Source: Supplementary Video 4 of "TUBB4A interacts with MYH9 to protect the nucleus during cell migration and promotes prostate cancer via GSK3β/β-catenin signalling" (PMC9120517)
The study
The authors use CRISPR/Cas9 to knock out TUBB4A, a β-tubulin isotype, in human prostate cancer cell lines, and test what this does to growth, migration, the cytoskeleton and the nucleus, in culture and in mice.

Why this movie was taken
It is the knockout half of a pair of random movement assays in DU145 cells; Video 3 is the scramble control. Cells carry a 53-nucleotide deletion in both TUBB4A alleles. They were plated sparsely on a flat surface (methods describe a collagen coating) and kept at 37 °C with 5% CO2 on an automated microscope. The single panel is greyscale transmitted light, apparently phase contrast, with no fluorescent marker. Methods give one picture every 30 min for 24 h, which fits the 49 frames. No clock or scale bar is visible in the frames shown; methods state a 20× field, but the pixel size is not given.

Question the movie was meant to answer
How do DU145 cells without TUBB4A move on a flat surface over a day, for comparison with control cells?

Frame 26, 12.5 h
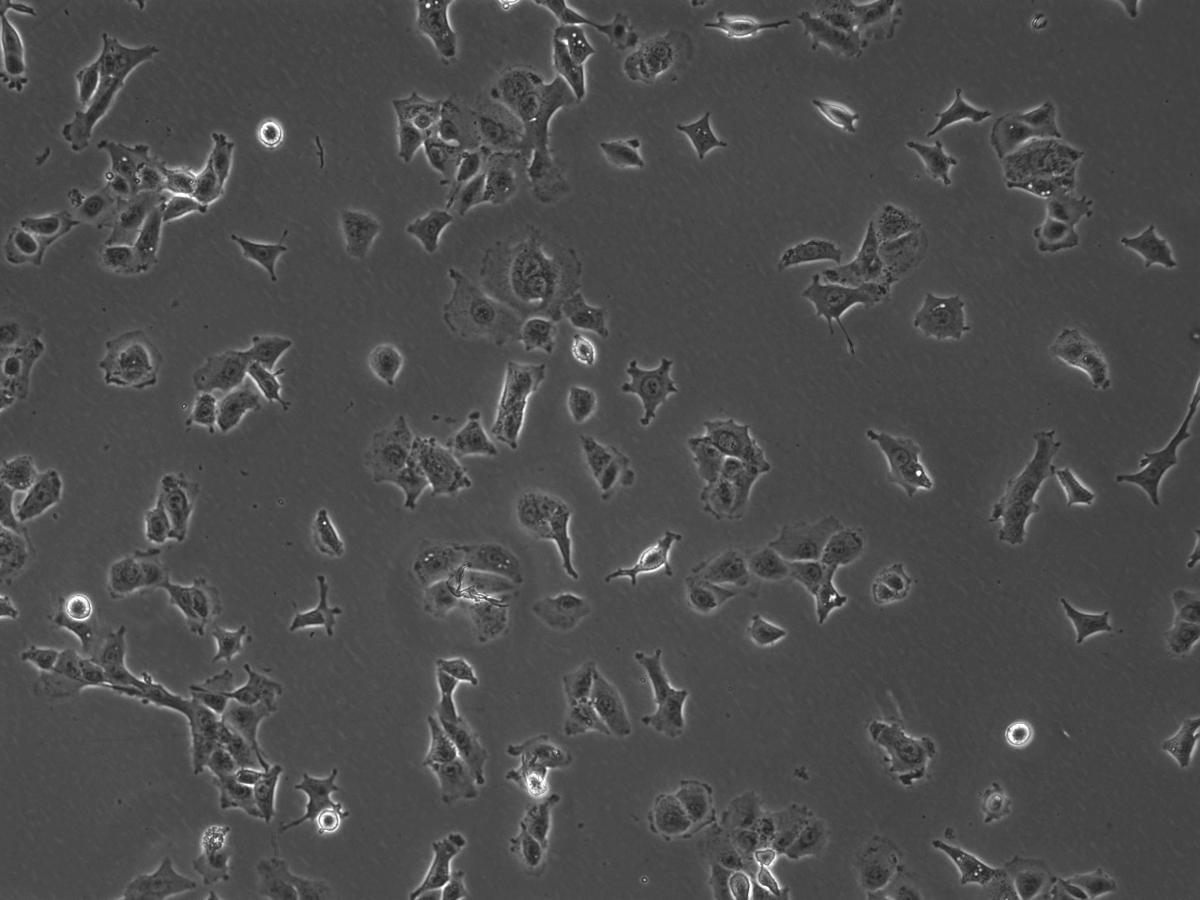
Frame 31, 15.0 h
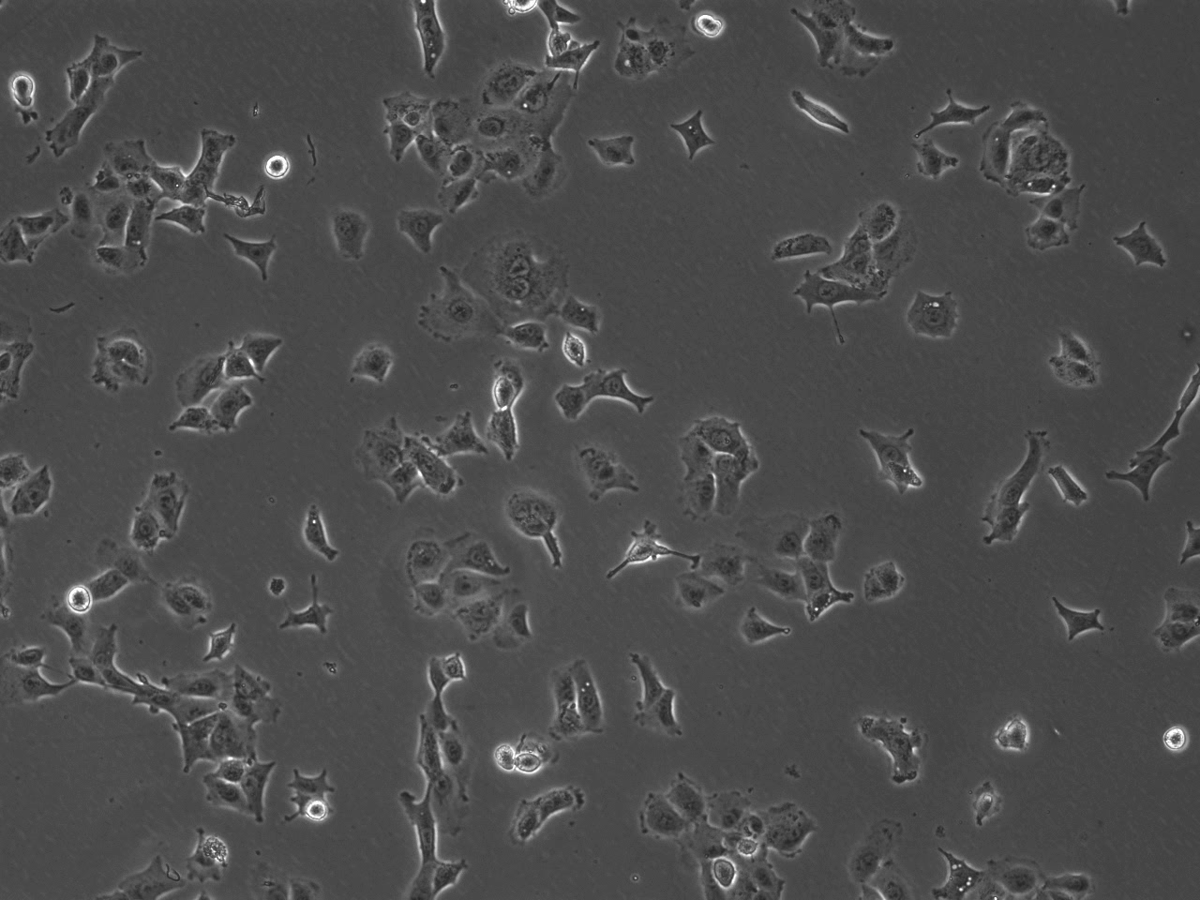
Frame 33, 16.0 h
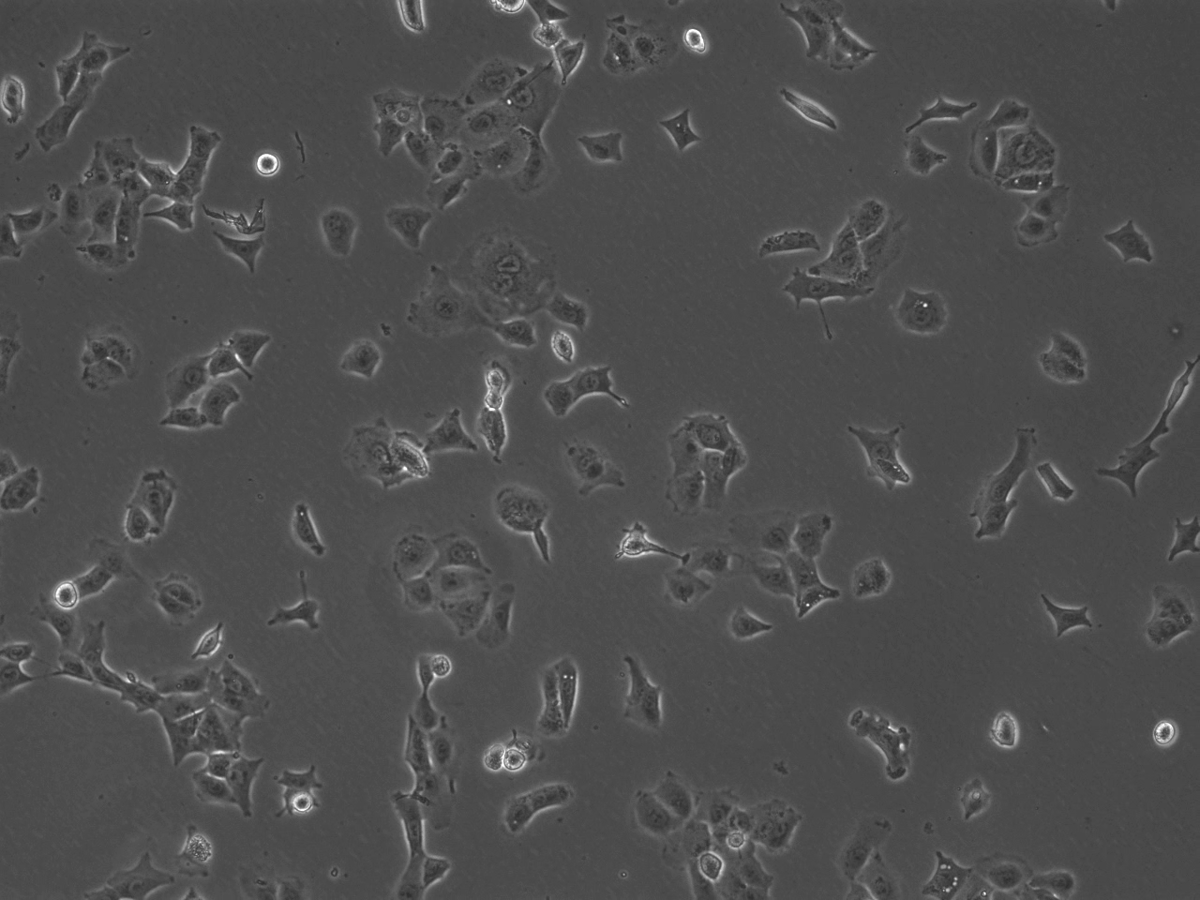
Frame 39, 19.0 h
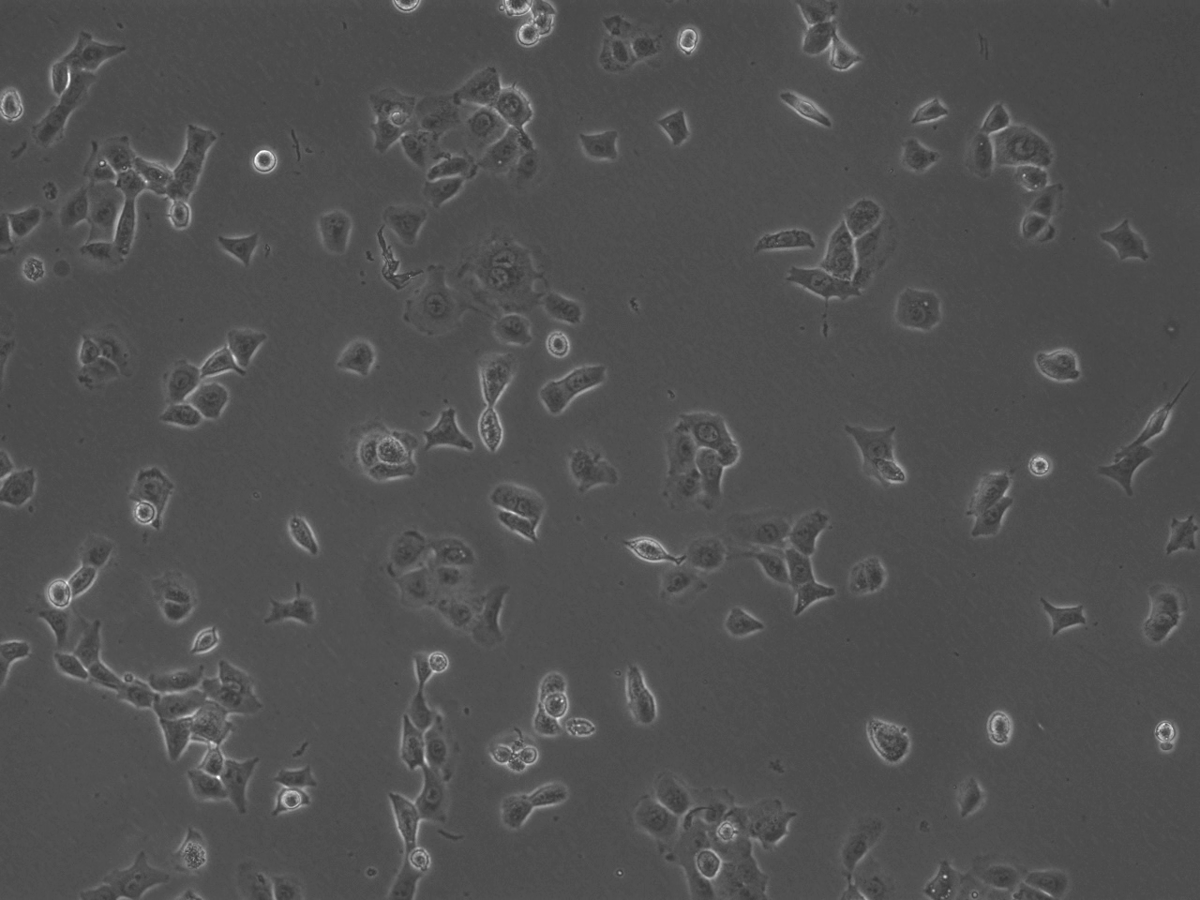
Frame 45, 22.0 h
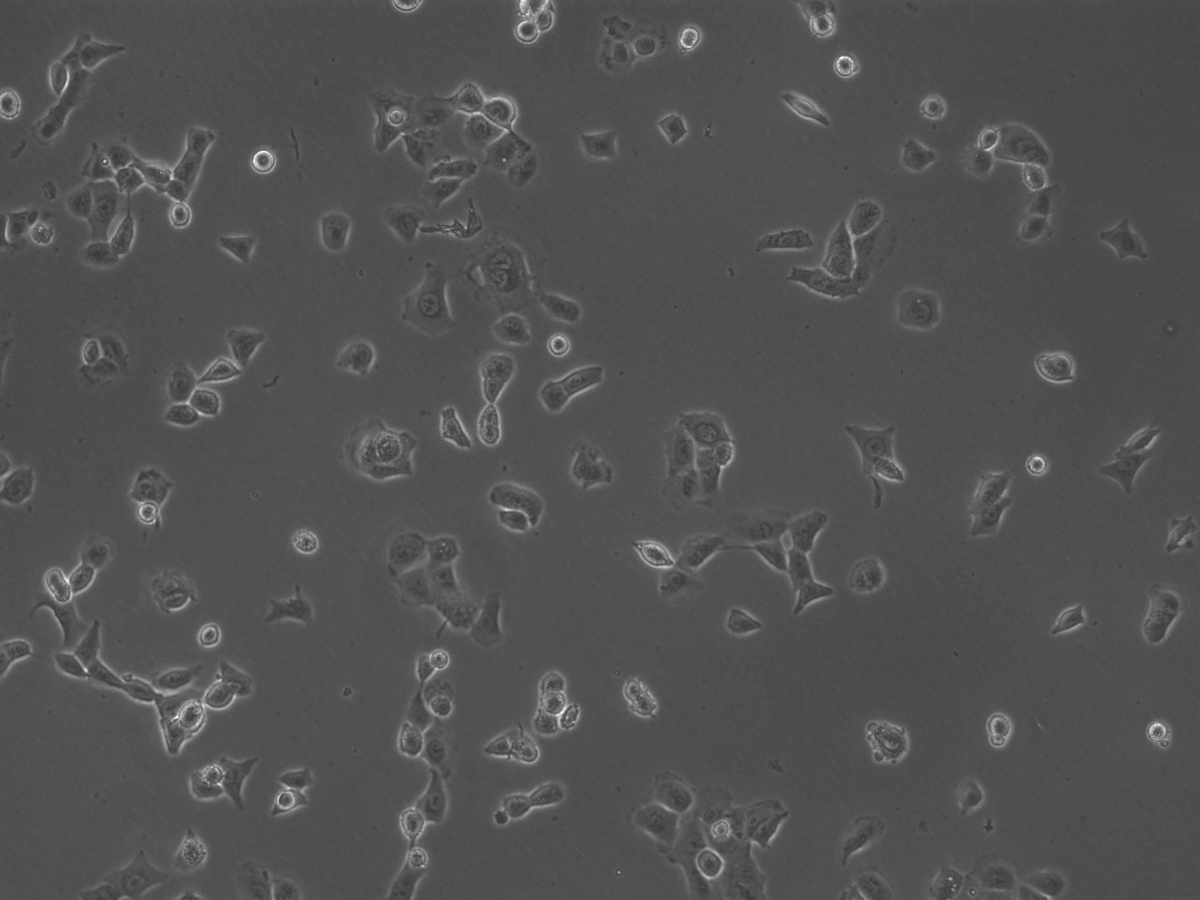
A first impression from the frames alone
Mitotic trouble may begin at about 11 h, before the common disturbance at 14.5-15.5 h. Frames: cells that rounded between about 2.5 and 8.5 h mostly became clear daughters within 1-2 h, apart from the central cell. Of four that rounded at about 11-13 h, one elongated and re-spread as one cell, two never gave clear daughters, and the top cell became two-lobed but then stayed compact. The 11-12.5 h group should have split before the field shift if they were mitoses like the earlier ones. Inference: a culture stress may start earlier than the optical signs show, or knockout cells may show a delayed mitotic defect. Known: mitosis depends on microtubules and is sensitive to stress. Four cells is a very small sample.

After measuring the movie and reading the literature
No clear early onset of cell-division trouble
Of five tubulin-knockout prostate cancer cells that rounded up between 11 and 13 hours, four began to divide on the usual schedule and one stalled, so this movie gives no good evidence that division trouble starts before the disturbance at about 15 hours that also hits the control movie.

The question was whether knockout cells start having trouble dividing at about 11 h, before the field jumps at about 15 h. The tests that would settle it (several wells, chromosome and tubulin markers, faster frames, temperature logs, blinded scoring) cannot be run on this material. What can be counted does not support the claim.

I found five knockout cells rounding at 11-13 h, four of them the first reader's; four of the five began to furrow before the shift. The lower-right cell furrows on time at 13.0 h but unequally, with blebs, and later flattens as what looks like one body. The lower-left cell is plainly two-lobed at 14.0 h, then coalesces from 14.5 h. The top cell gives two equal daughters at 14.0-14.5 h and is compact only after the shift. A fifth, unlisted cell splits cleanly at 12.5 h. Only the left cell never furrows.

Rounding-to-furrow times match earlier knockout divisions: 0.5-2.0 h in nine, 0.5-1.5 h in four. Outcomes lean the other way: abnormal in 3 of 5 late cells against 1 of 9 early (p=0.09), or 3 of 11 once two early cells that re-spread undivided are included (about 0.30). Counting the top cell gives p=0.02 against 1 of 9, though it looks abnormal only after the shift. An apparently failed division already occurs at 5.5-9.5 h, so failures do not start at 11 h.

The scramble control is mixed but mostly normal: of nine roundings at 11-13 h, seven furrowed, one was irregular and blebbing, one left view; one furrowed pair stayed blebbing. Abnormal cells, 2 of 8 followed, do not differ clearly from 3 of 5.

A culture-wide stress at 11 h should show across the field. Decorrelation within cells is flat or slightly rising through 14.5 h in both genotypes, then collapses to about 0.13 in both; focus and contrast agree. Neither PC3 movie shows the disturbance.

My inference is two sporadic abnormal cells grouped with two that had furrowed on time. A low-rate knockout defect or a mild early stress is not excluded. Mechanism is untested: without markers I cannot tell stalled mitosis from dying, or furrow regression from re-apposed daughters.

In the parts read, the paper reports no mitotic timing; Fig. S3B, which shows this experiment, is only stills. The nearest opened division study in DU145, PMC6099941, is drug-induced. A practical note, not novel biology: both DU145 movement movies (2 of 2) lose motion and focus after about 15 h, so motility is best compared on the first 14.5 h.

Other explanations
(a) Culture stress from about 11 h, about 7%. For: A, B and the start of C's coalescence precede f31; control also has #102 and #90 abnormal and #107 lost. Against: 7 of 9 control roundings furrowed and neither motility nor focus changes before f31.
(b) A TUBB4A-dependent division defect present throughout, about 10%. For: KO abnormal 3/5 late, #26 and perhaps #3 early; mean round-to-furrow 1.1 h vs 0.9 h in control. Against: medians both 1.0 h, p=0.18 (before the last control recount), 2 of 8 control cells abnormal too, one well per genotype.
(c) Not mitotic (detaching or dying). A, C and D round from flat and then furrow, so unlikely (about 10%); B never furrows, perhaps 40%. These are per-cell odds and overlap with the main reading. Rounding and re-spreading without division occurs in both movies (KO #3, #34; control #39, #82).
(d) Defocus or drift hiding lobes: possible for C and D at f31-33, not for A and B before f31.

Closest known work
Nearest opened paper on division in this cell line: PMC6099941 (passages). Same: DU145, incomplete cytokinesis. Differs: caused by plagiochiline A, fixed stained cells at 48 h, late bridges; no knockout, no timing of onset.
PMC9120517 (source, opened): same cells and movie; migration and DNA damage, not mitosis.
PMC7692294 (passages): review of the tubulin code in mitosis; no TUBB4A-knockout mitosis data in passages read.
Abstract openings only: PMC11395477, PMC7348894 (myosin IIA in cytokinesis), PMC9520339, PMC2834648 (drug-induced mitotic arrest and slippage).
Searches on TUBB4A with mitosis, cytokinesis or cell division returned no TUBB4A-knockout mitotic-timing paper. What is left as new: nothing established.

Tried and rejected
Automatic bright-round tracks alone: broken tracks, so used only to find events, then scored by eye; they can also miss faint roundings and include non-mitotic cells. First control count ('nearly all split', 1/7 abnormal) was replaced by the full 9-cell count. The early KO denominator of 9 had left out #3 and #34; both versions are reported. The p=0.02 for late failures was set aside since it counts D, abnormal only after the shift, but is reported. First PC3 drift test locked to the burned-in caption; repeated cropped. No blinding or second observer.

